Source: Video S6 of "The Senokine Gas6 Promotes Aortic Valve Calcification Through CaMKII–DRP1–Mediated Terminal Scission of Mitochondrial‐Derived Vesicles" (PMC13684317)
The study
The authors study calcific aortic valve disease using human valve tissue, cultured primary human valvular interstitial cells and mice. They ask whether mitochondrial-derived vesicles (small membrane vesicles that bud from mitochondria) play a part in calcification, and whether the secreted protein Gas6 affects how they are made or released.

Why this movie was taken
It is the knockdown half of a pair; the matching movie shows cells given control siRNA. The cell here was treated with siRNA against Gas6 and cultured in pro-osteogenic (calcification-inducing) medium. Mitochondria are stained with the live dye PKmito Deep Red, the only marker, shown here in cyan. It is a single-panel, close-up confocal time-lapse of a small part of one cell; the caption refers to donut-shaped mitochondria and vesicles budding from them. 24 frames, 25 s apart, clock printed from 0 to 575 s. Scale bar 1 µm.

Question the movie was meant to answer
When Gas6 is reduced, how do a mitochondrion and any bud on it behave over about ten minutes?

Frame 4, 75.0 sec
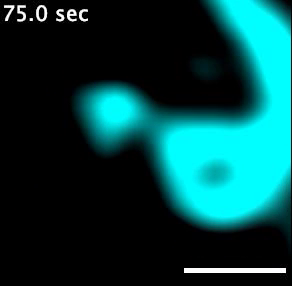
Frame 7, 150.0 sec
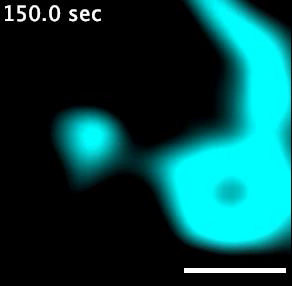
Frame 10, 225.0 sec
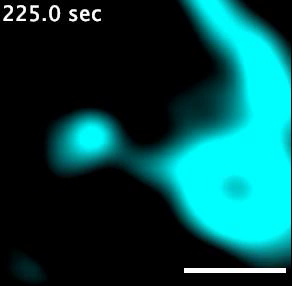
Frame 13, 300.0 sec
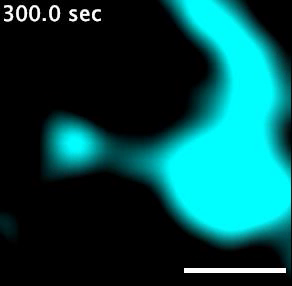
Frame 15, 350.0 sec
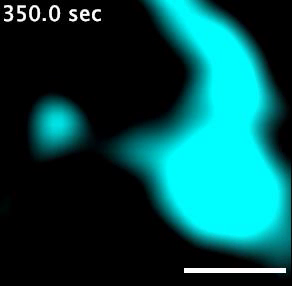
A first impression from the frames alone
Net neck lengthening is step-like and lasting, and the bud travels with the parent's bend while the lobe stays behind. Bud-to-lobe-centre distance is about 1.1-1.2 µm from 50 to 125 s, about 1.3-1.55 µm from 150 to 275 s and about 1.6-1.85 µm from 375 s on, without returning to its first value. Beneath the short recoils there is lasting creep. Between the start and end, the bud and the inner bend of the parent tubule both shift about 0.6-0.7 µm the same way, while the lobe centre returns close to its starting position. Bud-to-bend distance shows no clear trend. The neck may therefore lengthen partly because the parent swings over a lobe that is held in place, rather than because the bud is towed away. Distances are by-eye readings, and the bend is defined by a saturated edge.

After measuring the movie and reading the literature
Bud drifts from its ring as tether lengthens
In one cell with less Gas6, a mitochondrial bud moves lastingly away from the ring-like part of its parent as a dim tapering bridge grows between them; the parent's arm leans the same way, and whether that lean helps stretch the bridge is not settled.

This rests on one bud in one Gas6-depleted valve cell. The one other long-tethered bud that could be measured, under the DRP1 inhibitor Mdivi-1, did not lengthen. What moves the bud, and whether anything holds the lobe, cannot be tested here: only mitochondria are stained.

The movie shows a small bud joined by a faint bridge to a ring-like lobe at the lower end of a bent parent tubule. The first reader proposed that the neck lengthens in lasting steps, partly because the parent swings over a lobe held still.

The lengthening is in the pixels. Bud-to-lobe distance averages 1.19, 1.49, 1.65 and 1.70 µm in successive quarters and never returns to its early range. Step-like is fair for the change at 125-150 s; later growth is gradual, and two steps fit only modestly better than a smooth curve. An undirected random walk could also give the net change (42% of runs).

The length is added on the parent side. The dimmest point stays about 0.4 µm from the bud, while the bridge between it and the bright lobe grows from 0.24 to 0.59-0.70 µm, the lower figure after allowing for dimming. In a simple blur model a uniform tether would not do this, but a taper would. I infer a taper drawn from the parent's shoulder.

The proposed cause is partly supported, and two views of the event disagree. In this movie the bud has made 75% of its shift when the tubule edge has made 24-53%, whichever height or threshold is used; its biggest jumps are its own, and step by step the two are uncorrelated. In the 3D video of the same event, bud, bend and tubule tip shift together relative to the lobe, and bud-to-bend distance is flat. The lobe is not held: it wanders 0.4 µm, and its return rests on late frames.

The 3D video cannot settle this: several frames appear left out, including those around the main jump, and its scale bar gives distances 1.38 times smaller.

The paper states that buds remain on 'elongated necks' but, in the passages read, does not track them; its figures could not be opened. The nearest work opened shows pulled tubules that extend or retract, and rarely divide when DRP1 is reduced. This is a modest new case of a known kind. Deciding the cause needs unsaturated 3D tracks with microtubules, ER and a cell-fixed marker.

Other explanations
1. First reader's swing of the parent over an anchored lobe as a main cause (about 28%). For: common slow trend; in the 3D render bud, bend and tip shift together relative to the lobe and bud-bend distance is flat. Against: in the 2D movie the bud leads, jumps alone, and the tubule's late swing adds no length; the lobe is not stationary.

2. Undirected wandering of a flexible tether (about 17%). For: the sign-flip null reaches the net change in 42% of runs, one track. Against: no return in the last nine frames; the null ignores the recoils (inference).

3. Rotation, focus or display effect as the whole explanation (about 5%). For: 11-16% of pixels saturated, bud peak falls from 255 to 194, field jitter shared by lobe and tubule (r=0.78). Against: two lobe landmarks agree, dimming-scaled thresholds still show the bridge growing 0.24 to 0.59 µm, and the 3D render shows the same relative growth.

4. Phototoxic shape change under red-dye imaging: cannot be excluded. Known in fibroblasts with fission reduced (PMC11853634), but as a pearl-necklace pattern, not seen here; S9, same dye and interval, does not lengthen.

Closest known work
Nearest: PMC10998583 (opened, selected passages). Thin tubules pulled from mitochondrial bodies either disconnect or retract; tensile force drives it; with DRP1 or MFF knocked down, light-driven pulling still extends tubules but few divide. Same: a lengthening tether with recoil and no lasting scission. Differs: long thin tubules in COS-7 and other lines, force imposed or inferred. Left as new: only the quantified time course in this one bud and the parent-side position of the added length.

PMC7478960 (opened, selected passages): KIF5B-driven dynamic tubulation, extension and retraction, still frequent with Drp1 depleted. Differs: nucleoid transport, rapid tubules.

PMC10008531 (opened, selected passages): cytoskeleton filaments transmit jitter to mitochondria and shape their bending. Differs: no buds.

PMC11853634 (opened, selected passages): red-dye phototoxicity with reduced fission gives constricted fibroblast mitochondria; a caution.

PMC13627768, a 2026 review of mitochondrial pearling: seen in search only, not opened.

PMC13684317, the source (opened): elongated necks stated, dynamics not measured in the passages read.

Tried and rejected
Bud and bend moving equally from start to end: -0.70 against -0.29 or -0.57 µm. Lobe anchored: it wanders 0.4 µm. A single clean step: worse than a line (AICc -97.2 against -104.7). Bud leading the arm as a general result: holds in the 2D movie, not in the 3D render. Blur alone fixing the dim point: not supported for a uniform or absent tether. Continued bridge growth after 300 s: removed by scaling for dimming. S7 as independent 3D proof: same stacks, frames omitted, scale differs. S9 tracking by distance-map centre failed in three frames, so distance to body centroid was used. Crotch at threshold 245: script error, not used. One tubule-edge combination had a missing frame, not used.

